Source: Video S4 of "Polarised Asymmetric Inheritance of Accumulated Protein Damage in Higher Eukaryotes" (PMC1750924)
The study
The authors express aggregation-prone polyglutamine fragments of huntingtin in cultured mammalian cells and study cells that have gathered the misfolded protein into an aggresome, an inclusion next to the microtubule organizing center. They also examine patient intestinal tissue and Drosophila neural precursor cells.

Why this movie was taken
It is one of the live recordings of aggresome-containing HEK293 (human embryonic kidney) cells. Cells were transiently transfected with HDQ119-EYFP, a huntingtin exon-1 fragment with 119 glutamines (shown green; very bright signal may look yellow), and with histone H2B-mRFPruby, which marks DNA (red). There is a single panel. Each frame is a projection of 14 confocal planes about 1 µm apart, taken every 10 min at 37 °C. The printed clock runs from 0 to 7200 s (the first label reads "Ks", apparently a label glitch). No scale bar is given, and there is no untransfected control in this file.

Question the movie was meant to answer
How do cells carrying an aggresome behave over time with respect to cell division, and where is the aggregated protein throughout the recording?

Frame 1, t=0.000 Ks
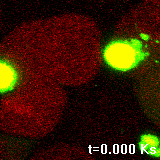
These HEK293 cells are handling a huntingtin fragment, HDQ119-EYFP, whose 119-glutamine tract makes it misfold and stick to itself. In other work, small aggregates formed in the cytoplasm are carried by dynein along microtubules to the microtubule organizing center, where they merge into an aggresome, a deposit that probably limits their toxic contacts and gathers them near degradation machinery (PMC9033585). This creates a problem at division: the centrosome duplicates and forms two spindle poles, so a single neighbouring inclusion could be shared, broken up, or left to one daughter. H2B-mRFP should reveal the chromosomes while EYFP shows where the aggregate goes.

At the start, HDQ119-EYFP is already concentrated in three compact inclusions. One lies partly outside the field in a notch between two H2B-mRFP lobes (called the edge aggresome below), and a smaller one is also cut off, near dim neighbours. The large inclusion across from the notch has a lobed side with small aggregates scattered beyond it, consistent with continuing collection, although one frame cannot show transport. Faint EYFP in two neighbouring areas suggests some protein remains dispersed there.

H2B-mRFP is weak and spread through broad, rounded areas, with no clear metaphase plate or separated chromosome sets, so the cells look most like interphase. The two lobes beside the edge aggresome meet without a DNA-free gap. A slightly brighter patch in the smaller lobe may be denser chromatin or overlap in the projection. Cell boundaries are unmarked, so which cell owns each inclusion is still uncertain.

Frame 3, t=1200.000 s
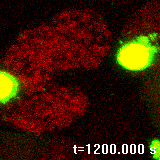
Two neighbouring H2B-mRFP territories beside the edge aggresome have probably entered prophase. At 600 s their chromatin was still smooth. By 1200 s it has become brighter, coarse clumps with darker gaps and ragged margins, as expected when Cdk1 activity and condensin compact chromatin. The nucleus next to the central inclusion stays smooth, so sharper focus alone is an unlikely explanation. Whether the nuclear envelope has broken down cannot be told from these markers.

The two territories change within the same 10 minutes and flank the same aggresome. This suggests a shared cytoplasm, either one binucleate cell or one deeply lobed nucleus, although two synchronous sister cells remain possible.

The edge aggresome stays a single compact mass as chromatin condenses, so entering mitosis has not visibly dispersed or split it. The central inclusion and its satellite aggregates shift together without breaking up, and some of that movement may be field drift.

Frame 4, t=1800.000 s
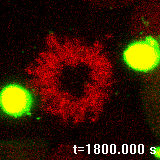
The cell beside the edge aggresome has moved into prometaphase. Its two H2B-mRFP territories have joined into one rosette of condensed chromosomes, with arms pointing outward around a DNA-free centre. Chromosomes from both territories could mix this way only if they shared a cytoplasm, so two sister cells now look unlikely; a binucleate cell or one lobed nucleus both still fit. The nuclear envelope has presumably broken down, letting microtubules capture the chromosomes. In other human cells, such rings form around the early spindle; this one could be a bipolar spindle seen end-on or a monopolar array, since spindle and poles are unlabelled.

The aggresome stays one compact mass just outside the ring, so it has been neither dispersed nor drawn into the clear centre. It shifted further than the other inclusions, beyond shared drift, probably as the cell rounded and its microtubules reorganised. The central inclusion also persists, though its satellites have rearranged.

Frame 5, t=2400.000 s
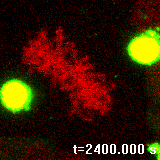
The dividing cell's chromosomes have gathered into one broad, oblique plate, so the cell has reached late prometaphase or early metaphase. Ten minutes ago H2B-mRFP formed a ring with an empty centre. A bipolar spindle whose chromosome ring has turned from end-on to edge-on would explain this, probably together with continuing congression by kinetochore microtubules and chromokinesins. The plate makes the monopolar array raised earlier unlikely. Its ragged margins and protruding arms suggest that alignment is incomplete or that arms extend outward. No separated sister sets are visible, so anaphase has not begun.

The edge aggresome remains one compact mass to one side of the plate, roughly toward one presumed pole though off the inferred spindle axis. Its presence has not prevented alignment, and its position could bias it toward one daughter. The large lobed inclusion lies intact across the plate; without cell boundaries, it could belong to this cell or a neighbour. Both inclusions shifted only slightly, largely together, consistent with drift.

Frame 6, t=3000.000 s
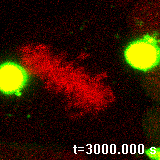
The dividing cell is still in late prometaphase or metaphase. Its chromosomes form a single, slightly narrower and more even plate that has rotated a little, so congression has probably continued. A small H2B-mRFP patch lies apart from the plate on the side facing the lobed inclusion, and another arm protrudes nearby. These could be chromosomes not yet aligned, which would keep the spindle checkpoint active and delay anaphase, although extended arms would look similar.

The edge aggresome has moved as one body, its small bud still attached, and now sits beside one end of the plate. The lobed inclusion shifted less and in the opposite direction, so drift cannot explain this, and the nearby plate end also turned the opposite way. The aggresome is therefore probably not locked to the spindle, which weakens my earlier suggestion that its position favours one pole. Cytoplasmic flow or cortical forces could have moved it. Being nearer the equator, at least in projection, it leaves the inheriting daughter undecided.

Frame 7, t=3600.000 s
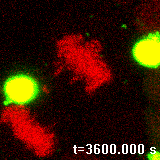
The cell has entered anaphase: the single plate has split into two parallel, well-separated H2B-mRFP sets on a bipolar axis, so aggresome-bearing cytoplasm has not blocked chromosome segregation. The spindle checkpoint must have been satisfied or overridden, letting APC/C activate separase to cut cohesin. Shortening kinetochore fibres and spindle elongation then probably pulled the sets apart, all within ten minutes.

Segregation may not be perfectly clean. One set trails thin arms toward the midzone, and a small H2B-mRFP patch lies between the sets near the aggresome. It carries only about 1% of one set's H2B-mRFP signal but stands well above the cytoplasm around it, so it could be a lagging chromosome or fragment.

The aggresome remains whole and now lies against one end of one chromosome set, on its midzone-facing side. Its attached bud has swung around it, so the mass probably rolled as a unit. This favours inheritance by one daughter, but no furrow is visible to settle it. The lobed inclusion lies beyond the other set, its owner still unknown.

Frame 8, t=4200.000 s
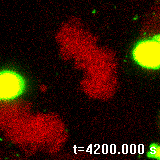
The two chromosome sets are in telophase and rebuilding daughter nuclei. Each dense H2B-mRFP bar has become a broader, dimmer, more even, lobed mass within ten minutes, as expected when Cdk1 activity falls, phosphatases reverse condensation and nuclear envelopes reform. The sets have hardly moved further apart, so most of their separation was already complete. Both nuclei are bent or bilobed, like the mother's chromatin before division, though this may only reflect uneven early expansion.

The small H2B-mRFP patch persists between the nuclei. It stayed nearly in place while the aggresome moved away, so it is not attached to the aggresome. A lagging chromosome or fragment is now more likely, and it could become a micronucleus.

The aggresome remains a compact mass beside the same daughter nucleus, partly outside the field, with no counterpart visible beside the other. This strengthens the case for one-sided inheritance, but cytokinesis cannot be confirmed without a membrane marker. The lobed inclusion beyond the other nucleus still has no clear owner.

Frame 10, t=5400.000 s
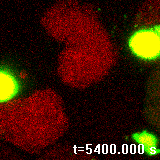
The two daughters are returning to interphase. Over these 20 minutes their nuclei keep expanding while H2B-mRFP becomes dimmer and more even, as expected when chromatin loosens and nuclear import swells the nucleus. The daughter away from the aggresome keeps a deeply cleft nucleus, whereas the one beside the aggresome fills out, with a shallow notch facing it. The aggresome may press on its nucleus, but the other nucleus's cleft shows that lobing does not require contact. The gap between the nuclei shrinks by more than half although their centres stay about equally far apart, so swelling, rather than the nuclei moving back together, probably closes it.

The small H2B-mRFP patch stays separate and has approached the aggresome, beyond what shared drift explains. It has kept about the same total signal since anaphase, so it is a lasting piece of chromatin, probably a micronucleus in that daughter.

The aggresome remains compact beside the same nucleus, and its sister has acquired no comparable mass, so inheritance still looks one-sided. The lobed inclusion continues to border a faint neighbouring nucleus and stays apart from the aggresome-free daughter, so a neighbour probably owns it.

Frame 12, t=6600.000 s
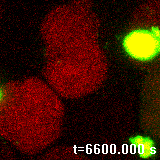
Both daughter nuclei are settling into interphase shape, and the rounding seems to be a general part of nuclear expansion. The aggresome-free nucleus loses its deep cleft over these 20 minutes, leaving only a shallow waist. The sister's notch also largely fills as the aggresome moves away, which fits relief of local pressure but does not require it. H2B-mRFP stays smooth in both.

The nuclei now nearly touch, separated by a narrow DNA-free gap. Respreading daughters could pack this way, but so could two nuclei in one cell after failed cytokinesis, so inheritance by one separate daughter remains an inference.

The aggresome has moved further than shared drift explains, and only its rim remains in the field, still bordering the same nucleus. The presumed micronucleus probably leaves with it: at 6000 s a last spot of H2B-mRFP lies against the aggresome's rim at the field edge, and by 6600 s it is gone. The sister shows faint EYFP specks and, around and over its nucleus, a very weak EYFP haze that has slowly risen, while EYFP over the other daughter's nucleus has not. This could be newly made HDQ119-EYFP still dispersed in a daughter without an aggresome, though a neighbour's overlapping cytoplasm could look similar.

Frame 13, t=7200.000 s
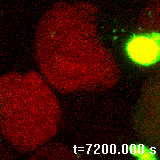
The daughters remain in early interphase. Their nuclei keep spreading and changing shape, with smooth H2B-mRFP and the narrow gap between them intact. The aggresome-free nucleus has pushed one lobe out past the lobed inclusion and now curves like a bean, with its hollow facing that inclusion; its earlier cleft was on the opposite side, toward its sister. The sister keeps a small notch between two lobes, so my earlier picture of steady rounding was too simple: the nuclei are still being remodelled, probably by respreading, cytoskeletal forces and crowding by neighbours.

The inherited aggresome has now left the field, so its final state cannot be checked. Small EYFP specks are clearer between the aggresome-free nucleus and the lobed inclusion, and a few overlie that nucleus in projection. The weak EYFP haze around this nucleus has also strengthened, while the cell-free ground nearby has not. The specks could be aggregates gathering toward the neighbour's inclusion or, with the haze, new protein in this daughter, so "aggresome-free" need not mean free of HDQ119-EYFP.

Overall, this cell divided its chromosomes while the aggresome stayed one compact mass beside one daughter nucleus until it passed out of view. One-sided inheritance fits best, though completed cytokinesis remains unproven.

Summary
HEK293 cells gather misfolded HDQ119-EYFP into large inclusions; in other work, dynein carries small aggregates along microtubules to the microtubule organizing center (PMC9033585). Division challenges this arrangement, because two spindle poles must form around one deposit. At 0 s the cell beside the edge aggresome was in interphase, with two H2B-mRFP territories. By 1200 s both were condensing, probably in prophase, and by 1800 s their chromosomes had joined in one prometaphase ring. A plate formed by 2400 s and persisted at 3000 s. By 3600 s the cell was in anaphase, with two separated chromosome sets, presumably after the checkpoint was satisfied and cohesin cleaved. Nuclei were reforming at 4200 s, then expanded and decondensed through 7200 s. The aggresome moved and probably rolled, but neither dispersed nor split while visible; its projected area differed by under 3% between 1800, 2400 and 3600 s, when it was wholly in view. It stayed beside one daughter nucleus and left the field by 7200 s. The lobed inclusion, probably a neighbour's, also persisted.

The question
The movie answers partly, but strongly on the main points. A cell carrying an aggresome can complete chromosome segregation: the ring at 1800 s, plates at 2400 and 3000 s, separated sets at 3600 s and reforming nuclei at 4200 s show this. The visible aggregate stays in one compact mass throughout mitosis, and from 3600 to 6600 s it lies beside only one chromosome set or nucleus. One-sided inheritance therefore fits best, leaving the other daughter with at most small specks and a very weak, slowly rising EYFP haze. Cytokinesis is unproven without a membrane marker, and the aggresome is out of view at 7200 s. From first visible condensation to separated sets took about 40 minutes, much as in another recording of the study showing a HEK293 cell with only dispersed HDQ119-EYFP, so no large delay is evident here. One cell of each kind, sampled every 10 minutes, cannot show how often this happens or exclude a modest delay.

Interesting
1. The aggresome separates from the expected pole position. At 3600 s it lies on the midzone-facing side of one chromosome set, so it may lose its centrosome attachment in mitosis. Moderately sure, since poles are unlabelled and this is a projection. Test: image labelled centrosomes and microtubules in 3D, and perturb dynein or actin.

2. The mother's two chromatin territories enter one spindle. She may have been binucleate and tetraploid, or had one nucleus bent around the aggresome. The bent nucleus now seems likelier: the territories meet without a gap at 0 and 600 s, they share the visible H2B-mRFP unequally, and in another aggresome-bearing HEK293 cell of the study chromatin condensed as a horseshoe around the inclusion. The shared mitosis is quite certain, its origin is not. Test: label the nuclear envelope and centrosomes, measure DNA content and compare cells without aggresomes.

3. A small H2B-mRFP patch lies between the sets at 3600 s and beside the aggresome at 5400 s, with a last trace at the aggresome's rim at 6000 s. It holds about 1% of one set's signal in four successive frames, so it is probably a lagging chromosome or fragment that became a micronucleus, as such chromosomes do in other cells (PMC6505630). Moderately sure of that, but whether the aggresome obstructed it is a guess: the cell with only dispersed protein also showed a detached dot at anaphase, gone ten minutes later. Test: label kinetochores and lamin, and count lagging chromosomes with and without aggresomes.

4. Dispersed EYFP appears to rise around the aggresome-free nucleus from about 5400 to 7200 s but not over its sister through 6600 s. This daughter may be making new HDQ119 with no aggresome to collect it. Low confidence, because the signal is very weak and a neighbour may overlap. Test: bleach the daughter and measure new EYFP with a membrane marker present.

